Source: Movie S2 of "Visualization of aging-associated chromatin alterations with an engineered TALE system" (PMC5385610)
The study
TALEs are DNA-binding proteins that can be designed to recognise a chosen sequence. The authors build fluorescent TALEs fused to thioredoxin (TTALEs), aimed at repeats such as telomeres, centromeres and ribosomal DNA, and test them as imaging probes in many human cell types and in ageing models.

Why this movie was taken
It tests the telomere probe in a human oocyte, a cell that cannot be expanded in culture. An unfertilised germinal vesicle (GV) stage oocyte, donated by a patient, was microinjected in the cytoplasm with plasmid encoding EGFP-TTALEtelo (green), designed to bind a 19-bp telomeric repeat. Single panel; the grey image appears to be transmitted light (not stated). Confocal, 20× objective, 488-nm laser, in maturation medium. Imaging began immediately after injection and lasted 8-12 h according to the text; the frame interval and the exact period covered by these 29 frames are not given, and no clock is printed. Scale bar 33 µm.

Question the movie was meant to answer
What does the green probe signal look like in a living human oocyte, where is it, and does it change over time?

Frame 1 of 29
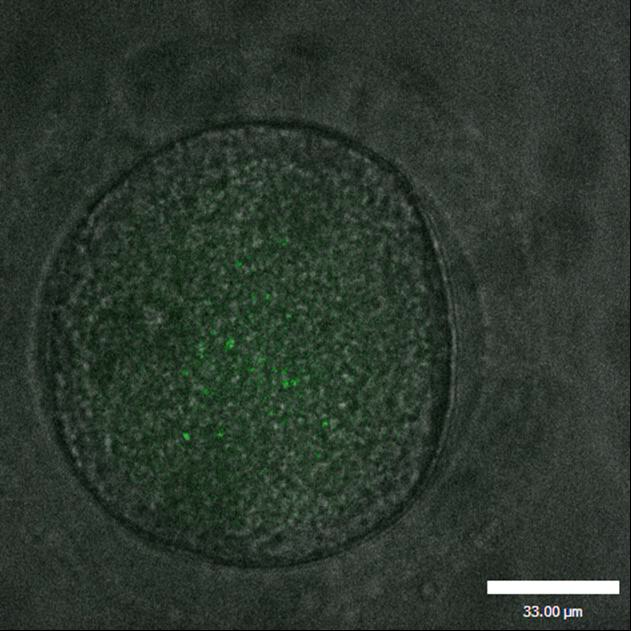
A human oocyte at the germinal vesicle (GV) stage is normally paused in prophase I, its paired, recombined chromosomes enclosed in a large nucleus, the GV. High cAMP holds this arrest; when it falls, CDK1 activation breaks down the GV and meiosis resumes. Telomeres cap the chromosome ends, and the probe should mark them as bright foci if EGFP-TTALEtelo is made, enters the nucleus and binds their repeats. Because plasmid was injected into the cytoplasm, the DNA must first reach the nucleus and be transcribed. That is a demanding step, since transcription falls as human GV oocytes grow and can stop in the largest ones (PMC10380668).

Here the oocyte is intact, about 104 by 112 µm, with a continuous surface, evenly granular cytoplasm and a faint outer layer that is probably zona pellucida. Sparse 488-nm-excited puncta, roughly 1-2 µm wide, sit over a weak haze in its central region. They spread across about 55 µm, wider than a typical human GV of about 28-33 µm (PMC10416848). A faint, rounded, granule-poor area about 30 µm across lies to one side and holds a small refractile body. It could be the GV, but its edge is too faint to be sure, and only a couple of puncta overlap it. Telomere binding therefore cannot be assumed: cytoplasmic probe aggregates or autofluorescent lipofuscin or lysosomes could look alike.

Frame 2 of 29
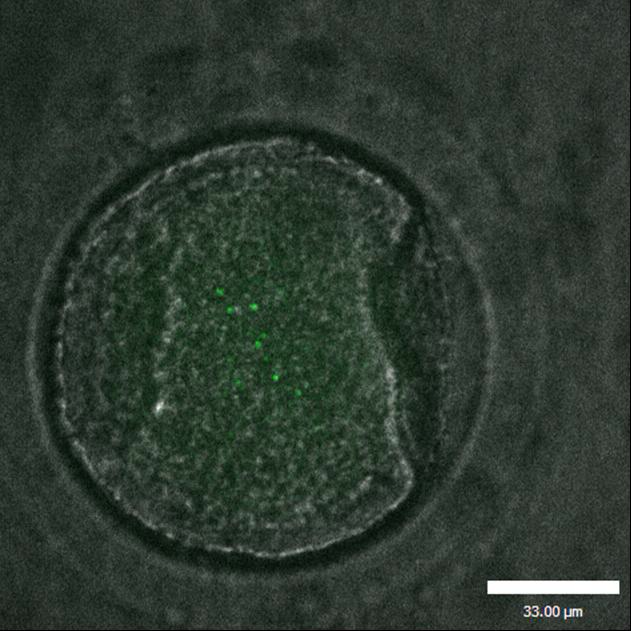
The oocyte is deeply dented: along one side its surface lies up to about 20 µm inside the zona, leaving a wide gap, while the rest of the cell still follows the zona. This should not be read as a dent formed since the previous frame. The two frames share no puncta and almost no cytoplasmic granules, so the first frame probably does not directly precede this one. A dent could be left by the injection needle, by fluid lost from the cell, or by local cortical contraction; nothing here separates them. A second refractile line crosses the cytoplasm on the opposite side and may be another fold of the surface. No polar body is visible in the gap, and this is not evidence of meiotic division.

Nine or ten puncta lie within roughly 20 × 26 µm, a span that could fit inside a GV. Telomere labelling is therefore possible, but no nuclear envelope is resolved. The weak haze is present in the cytoplasm, and no change in probe level can be judged from this step.

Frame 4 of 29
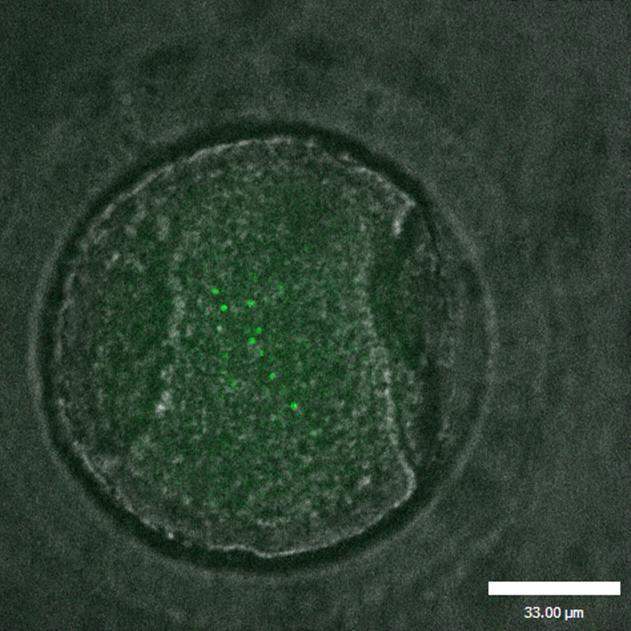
The puncta now behave like parts of one shared structure, with one exception. About eight of them can be followed one by one. Most shift together by only 1-2 µm and keep nearly the same arrangement, so they are not diffusing freely. The spot farthest along the chain moves about 3 µm away from the group in two successive steps and brightens, perhaps by coming into focus.

Telomeres in the GV would share such constraint, and a bivalent end could shift within the nucleoplasm. Granules or probe aggregates held in the actin-rich ooplasm would also do this, and the lone mover fits a transported vesicle equally well. A human GV oocyte has 46 chromosomes, so these few foci would be only a subset of telomeres in this plane.

The dent persists, and a shallow notch elsewhere in the cortex deepens slightly to about 1.5 µm, suggesting continuing local surface deformation. The haze looks brighter, but the medium brightens by the same proportion, so probe accumulation is not shown.

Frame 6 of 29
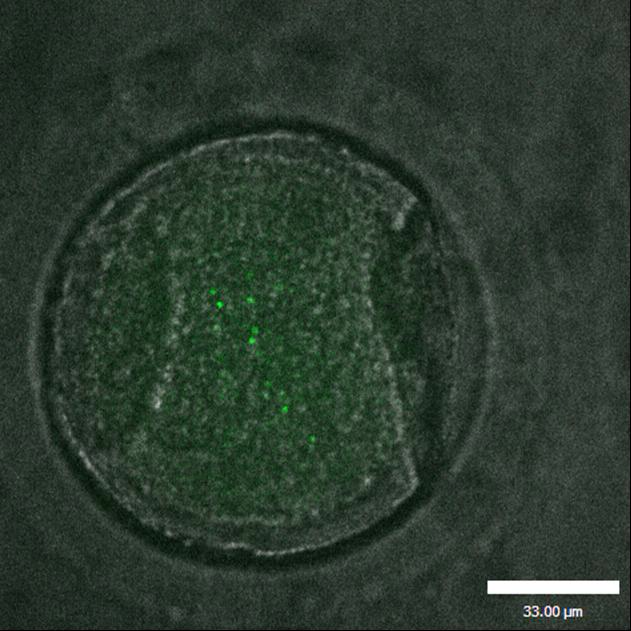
The puncta no longer fit easily inside one GV, which weakens the telomere reading. A spot becomes visible about 10 µm beyond the former end of the chain, stretching the set to roughly 45 µm end to end, more than a typical human GV of about 28-33 µm (PMC10416848). If the nucleus is of ordinary size and intact, at least some puncta are probably cytoplasmic, such as probe aggregates or autofluorescent granules. No nuclear envelope is visible to settle this, and GV breakdown is not shown.

The central spots still hold their arrangement within about 1 µm, consistent with confinement. The earlier lone mover now slips about 2 µm sideways instead of continuing outward, and its neighbour in the chain moves about 2 µm toward it, so neither shows sustained directed transport. Other puncta brighten or fade over single frames, best explained by passage through focus rather than probe binding or release.

The dent begins to relax: the lower part of its edge lies about 2 µm farther out, while the deepest part hardly moves and the small notch persists. The haze barely changes relative to the medium, giving no clear sign of probe accumulation.

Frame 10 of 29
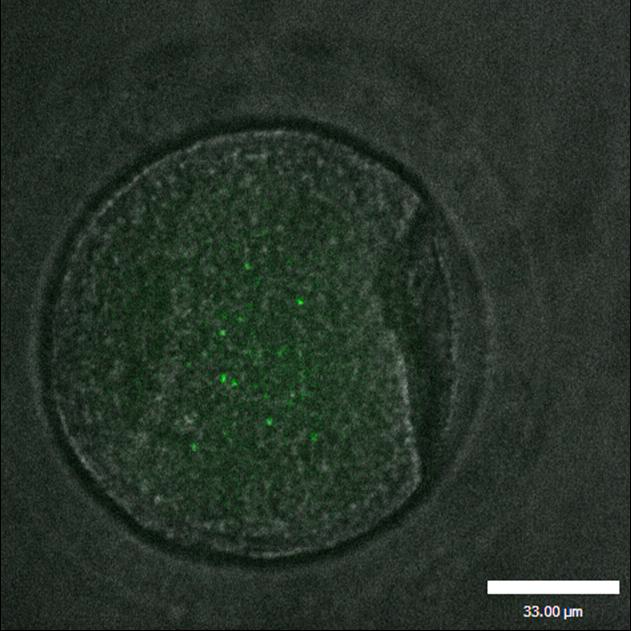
The oocyte's puncta no longer behave as one fixed group, so the reading of a single shared structure holds only over short intervals. The upper cluster is lost as a recognisable set. A pair of spots appears near the cell centre and then stays put within about 1-2 µm, while other spots become visible on both sides of it. The dent moves out over the same frames, by about 2-3.5 µm along its edge, and the refractile line on the opposite side fades by nearly half. Structures outside the cell show no abrupt change in focus, so the line may be a second surface fold that is flattening too. Cytoplasm shifting through the optical plane as the cell relaxes would then explain much of the spot turnover.

The puncta now span about 46 µm by 30 µm. That further weakens the idea that all are telomeres in one ordinary GV and favours cytoplasmic granules or probe aggregates for at least some.

The cell's haze rises by roughly 10-20% relative to the medium, although both look dimmer in absolute terms. New probe could do this, but so could fading of the medium or thicker cytoplasm in the light path as the folds flatten. Neither GV breakdown nor a polar body is visible.

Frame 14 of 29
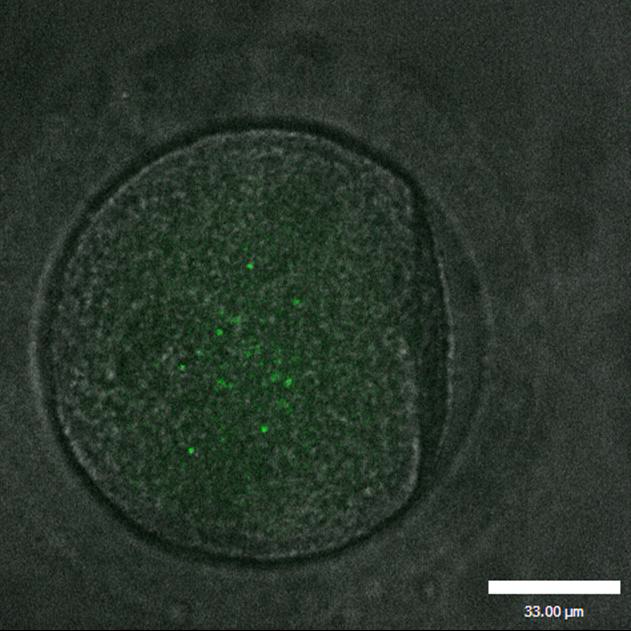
The oocyte is rounding up: its dented cortex has moved outward step by step until that side is nearly straight, with the deepest part now about 8 µm farther out and the sharp upper fold smoothed into a gentle shoulder. The small notch elsewhere has also filled. The rest of the outline barely moves, so real relaxation now seems likelier than refocusing alone. Actomyosin cortical tension probably evens out the surface, perhaps with recovery of volume after injection; neither is measured here.

Most puncta stay within about 1-2 µm while the nearby cortex travels much farther, so they are not carried with it. Several can be followed throughout, making the arrangement more stable than my previous note implied. The central pair fades and a few other spots appear, probably through focus. Cytoskeletal confinement would explain this, but the roughly 49 µm spread still argues against one ordinary GV containing every spot.

A faint, rounded area about 30 µm across begins to show where the refractile line had been, on the side away from the dent. It has the size of a GV, but its edge is incomplete, and most puncta lie outside it. The haze stays level relative to the medium, and no polar body is visible.

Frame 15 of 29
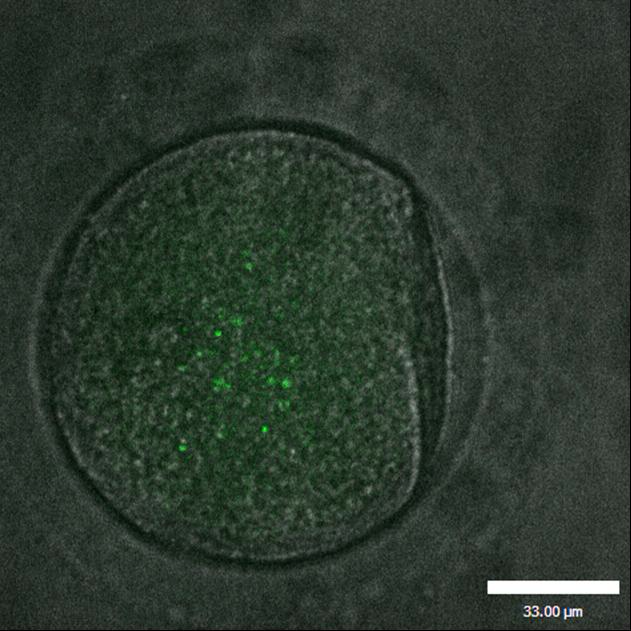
The oocyte holds most of its puncta in place while one of them moves independently. Nearly all the followed spots stay within about 0.5 µm, but the lowest outlying spot shifts about 2 µm toward the nearby cortex, away from the main group. One step cannot distinguish motor-driven transport from a local jostle of the cytoplasm. Different mobility within one set could mean that a loosely held vesicle or aggregate lies among spots anchored in the actin-rich ooplasm, or outside a nucleus that holds the others. It does not identify the anchored spots as telomeres.

The spot nearest the dented side is lost and the uppermost one dims. The cytoplasmic granules and inner rim look sharper, so a small focus change explains this better than probe release.

Rounding has paused: the flattened cortex makes no clear further outward step. The haze is not clearly stronger, and there is no resolved nuclear envelope or polar body.

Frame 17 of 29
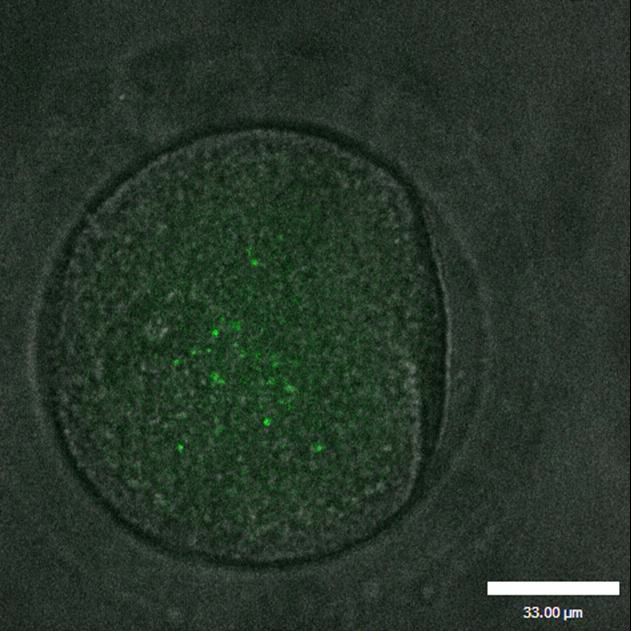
The oocyte keeps most of its puncta confined, but they are not rigidly linked. Several shift by 1-2 µm in different directions, outward on either side and inward near the lower end, so simple drift of the whole cell does not explain it. Local cytoplasmic motion, probably driven by actomyosin, could jostle tethered granules this way, though independent chromosome ends could also wander. The lowest outlying spot, which had stepped toward the cortex, now stays put, which weakens sustained transport for it.

A punctum reappears near the dented side, faint at first and then brighter, close to where one had been held several frames earlier. Return to nearly the same place fits a lasting granule passing through focus, not new probe binding, and the uppermost spot has brightened again in the same way. The set is again about 36 µm across and 50 µm long, still too wide for one ordinary GV.

The dented cortex has probably moved out very slightly further, especially along its upper half, but its edge is softer, so refocusing may contribute. Haze stands out more partly because granule contrast has fallen; relative to the medium it is unchanged.

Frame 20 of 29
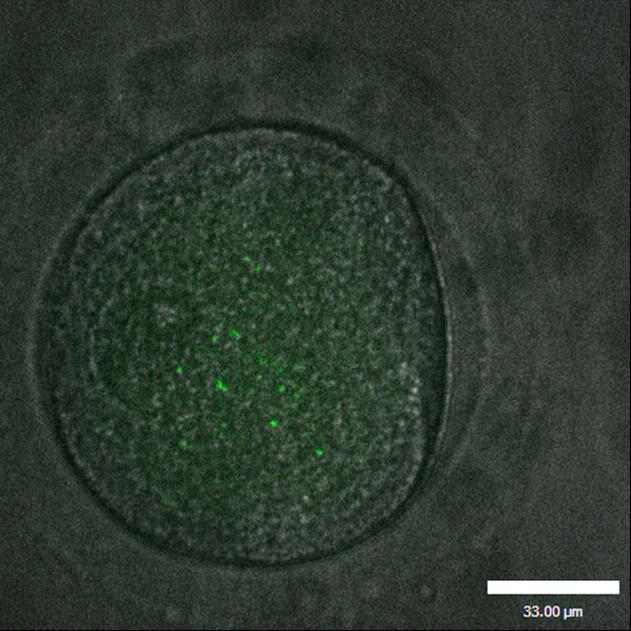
The oocyte now shows its likeliest nucleus: a rounded area about 30 µm across, beside the puncta and away from the former dent, with a refractile body about 6 µm wide inside it. Its size matches a human GV (28-33 µm, PMC10416848), and the inner body could be a nucleolus, although its edge is faint and an organelle-poor zone could look similar. Only about two to five of more than twenty puncta overlap it, mostly near its inner edge, and the haze is no brighter within it. That argues against most puncta being telomeres. The inner body moves about 6-7 µm and partly returns; in mouse oocytes, cytoplasmic forces agitate the nucleus and increase nucleolar mobility (PMC9424315).

The puncta stay confined, but neighbours now move together. Four or five spots in the upper and middle part of the set shift about 1.5-2.5 µm in the same direction, mostly in the last step, while the cell outline stays put. The low outlying spot drifts about 1 µm the opposite way. Regional flow of the ooplasm, probably driven by actomyosin, would carry embedded granules or aggregates like this, although a small tilt of the cell could too.

The low spot dims early and stays faint as granule contrast sharpens, so leaving focus is likelier than probe loss. Cortical rounding has largely stalled, and the haze does not rise.

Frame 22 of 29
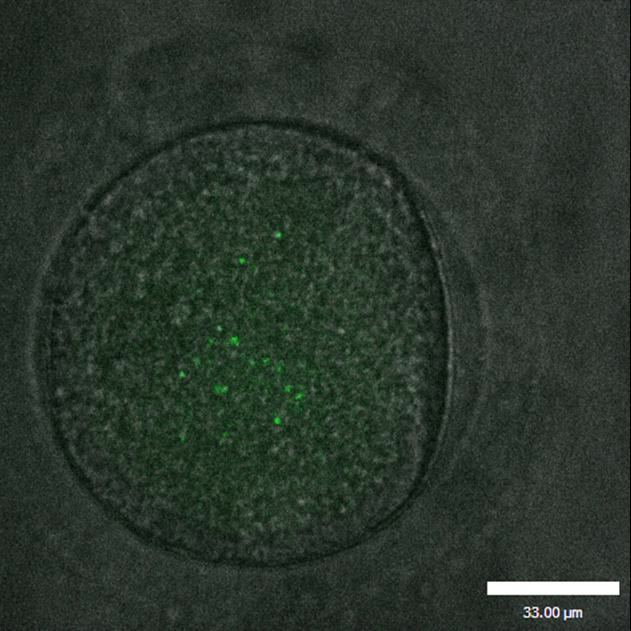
The oocyte's puncta draw slightly closer together while keeping their arrangement: several upper and middle members move 1-2 µm toward the lower ones, and two lower spots move about 1 µm the opposite way. The cell outline barely changes, so internal motion is likelier than whole-cell drift. Slow ooplasmic flow could cause it, with any axial tilt adding to the effect.

More foci become distinct, especially on the side facing the former dent. About a dozen now lie within roughly 30 µm, a group that would fit inside a GV by size alone. But the rounded area that is the best candidate for the GV lies beside this group, not around it, and holds only about one to four puncta near its edge. The core is therefore more probably cytoplasmic, as are the two bright spots well above it.

The candidate nucleus stays in nearly the same place and then blurs as the granules soften, while its refractile body remains visible. Such blurring fits a change of focus and is not evidence of GV breakdown. The outlying spot nearest the lower cortex dims and disappears over the same frames, probably also leaving focus. The haze shows no clear rise.

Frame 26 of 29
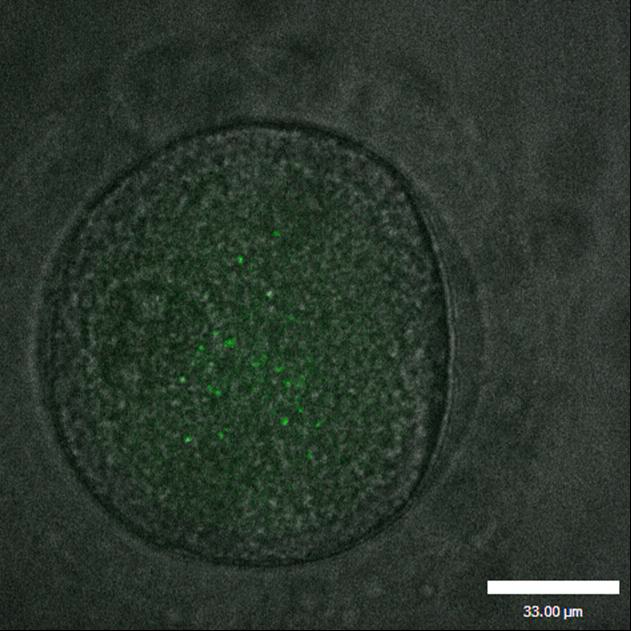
The oocyte's likeliest GV comes back into view in the same place, so it is probably a lasting structure. The rounded area is again about 30 µm across and more complete, with the refractile body inside it having moved about 7 µm. Only two to four of some 25-30 puncta overlap it. Its continued presence favours an unbroken GV, though a sharp nuclear envelope is still not resolved.

The puncta stay in nearly the same places while more foci become visible, so the signal looks more spread out. One focus emerges in the gap between the upper pair and the main group, faint at first and then distinct, and others appear toward the lower cortex on the flattened side. The set now spans about 55 µm by 34 µm without a clear gap. Together with its position beside the candidate nucleus, this favours cytoplasmic granules or probe aggregates for most foci.

The upper pair stays within about 0.5 µm, while some lower foci drift 1-2 µm apart, loosely reversing the earlier drawing together. Small back-and-forth jostling within the ooplasm would explain this better than sustained transport. One upper spot nearly vanishes and then returns in place, as passage through focus would produce.

The flattened cortex moves out by another 1-2 µm, a slow continuation of its rounding. The haze does not clearly rise, and no polar body is visible.

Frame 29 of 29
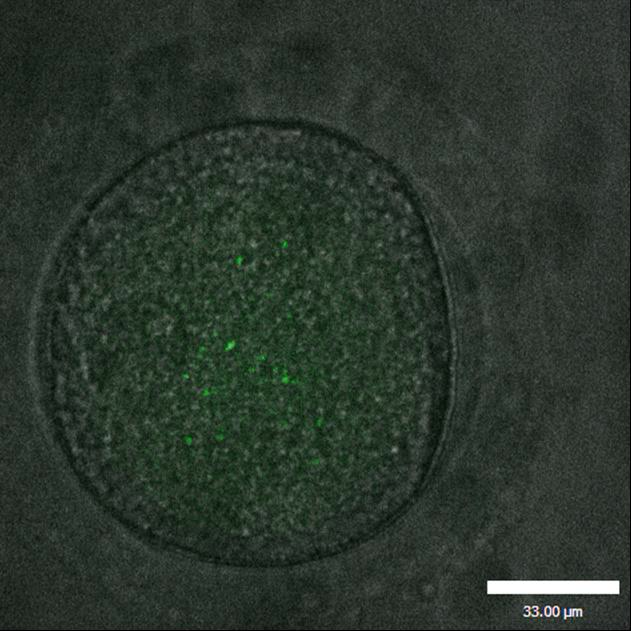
The oocyte ends the movie with most puncta still confined, but two at the margins move farther than their neighbours. The uppermost shifts about 3.5 µm, mostly inward, in uneven steps while its partner stays within about 0.5 µm, so the upper pair is not one rigid unit as its earlier stillness suggested. The lowest drifts about 2 µm toward the cortex, dimming. Local ooplasmic jostling or brief vesicle transport probably explains these independent moves better than whole-cell drift.

The focus that emerged below the upper pair fades in place, as does a bright lower one, while another spot dims and recovers. Passage through focus is likelier than probe unbinding, since the subcortical cytoplasm also sharpens.

The rounded area that is probably the GV, with its refractile body, persists beside the puncta, so there is no recognisable GV breakdown, and no polar body or haze rise appears. Its signal remains persistent, scattered puncta, only two to four of which overlap the candidate nucleus. Telomere labelling is therefore unlikely for most of them and unproven for the rest, because no DNA marker places any focus on chromosomes.

Frame 1 matches this last frame in outline, granules and about ten puncta within roughly 1.5 µm, as closely as neighbouring frames match each other. It is probably the next, latest image placed at the start.

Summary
A GV oocyte is normally held in prophase I with its chromosomes inside a large nucleus. The probe can mark telomeres only if its plasmid is expressed and the protein reaches that nucleus. Frame times are unknown, so I use frame numbers.

Frames 1 and 29 share the same outline, granules and about ten puncta within roughly 1.5 µm, as neighbouring frames do. Frame 1 is therefore almost certainly the latest image placed first, not evidence of a dent forming or of immediate labelling.

From frame 2, the oocyte is dented by up to 20 µm and has nine or ten clear puncta. Its surface moves out from about frame 5, fastest through frames 6-15, and creeps outward until the end, probably through cortical relaxation or volume recovery. Puncta mostly jostle by 1-3 µm, consistent with confinement. More are visible from about frame 9. From frame 13 a rounded area about 30 µm across, probably the GV, shows beside them and persists. No GV breakdown or polar body is seen.

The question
The movie answers partly. EGFP-channel signal appears as sparse, bright puncta, roughly 1-2 µm wide, over weak haze in the central oocyte (frames 6, 15, 20, 29). Individual foci move slightly, dim or reappear, some after several frames in nearly the same place. Relative to the medium, haze rises by about 25% between frames 2 and 10 and then stays level. New probe could cause this, but so could fading medium or the unfolding cell changing what lies in the light path, and the added puncta have the same doubt.

Most puncta are probably not telomeres. They spread over about 45-55 µm once the set is fully visible, wider than a human GV of 28-33 µm (PMC10416848), and from frame 13 usually no more than about five of twenty or more overlap the candidate nucleus. Haze is no brighter inside it. Probe aggregates or autofluorescent granules are likelier, but there is no DNA or nuclear-envelope marker and no uninjected control.

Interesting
First, the oocyte recovers from a deep one-sided dent (frames 6, 15, 20, 29), while a small notch and probably a second fold flatten too. Cortical tension, volume recovery or healing after injection could drive this. I am fairly sure the shape changes, but unsure of the cause. Z-stack volume measurements, sham injection and actomyosin inhibitors would separate these.

Second, the puncta barely follow the moving cortex, a small group shifts together around frame 20, and the refractile body inside the candidate GV, perhaps a nucleolus, wanders by 6-7 µm (frames 17-20, 22-26). In mouse oocytes cytoplasmic forces agitate the nucleus and its contents (PMC9424315); the same forces may act here. My confidence is moderate for confinement and low for mechanism. Three-dimensional tracking with actin and nuclear-envelope markers, plus actin disruption, would test it.

Third, most puncta lie outside the candidate GV, suggesting lipofuscin, lysosomes or probe aggregates; autofluorescent, lipofuscin-containing bodies are known in human oocytes (PMC6955588). I am moderately confident. Spectral imaging, uninjected and non-binding-TALE controls, and a DNA stain with telomere FISH would identify them.

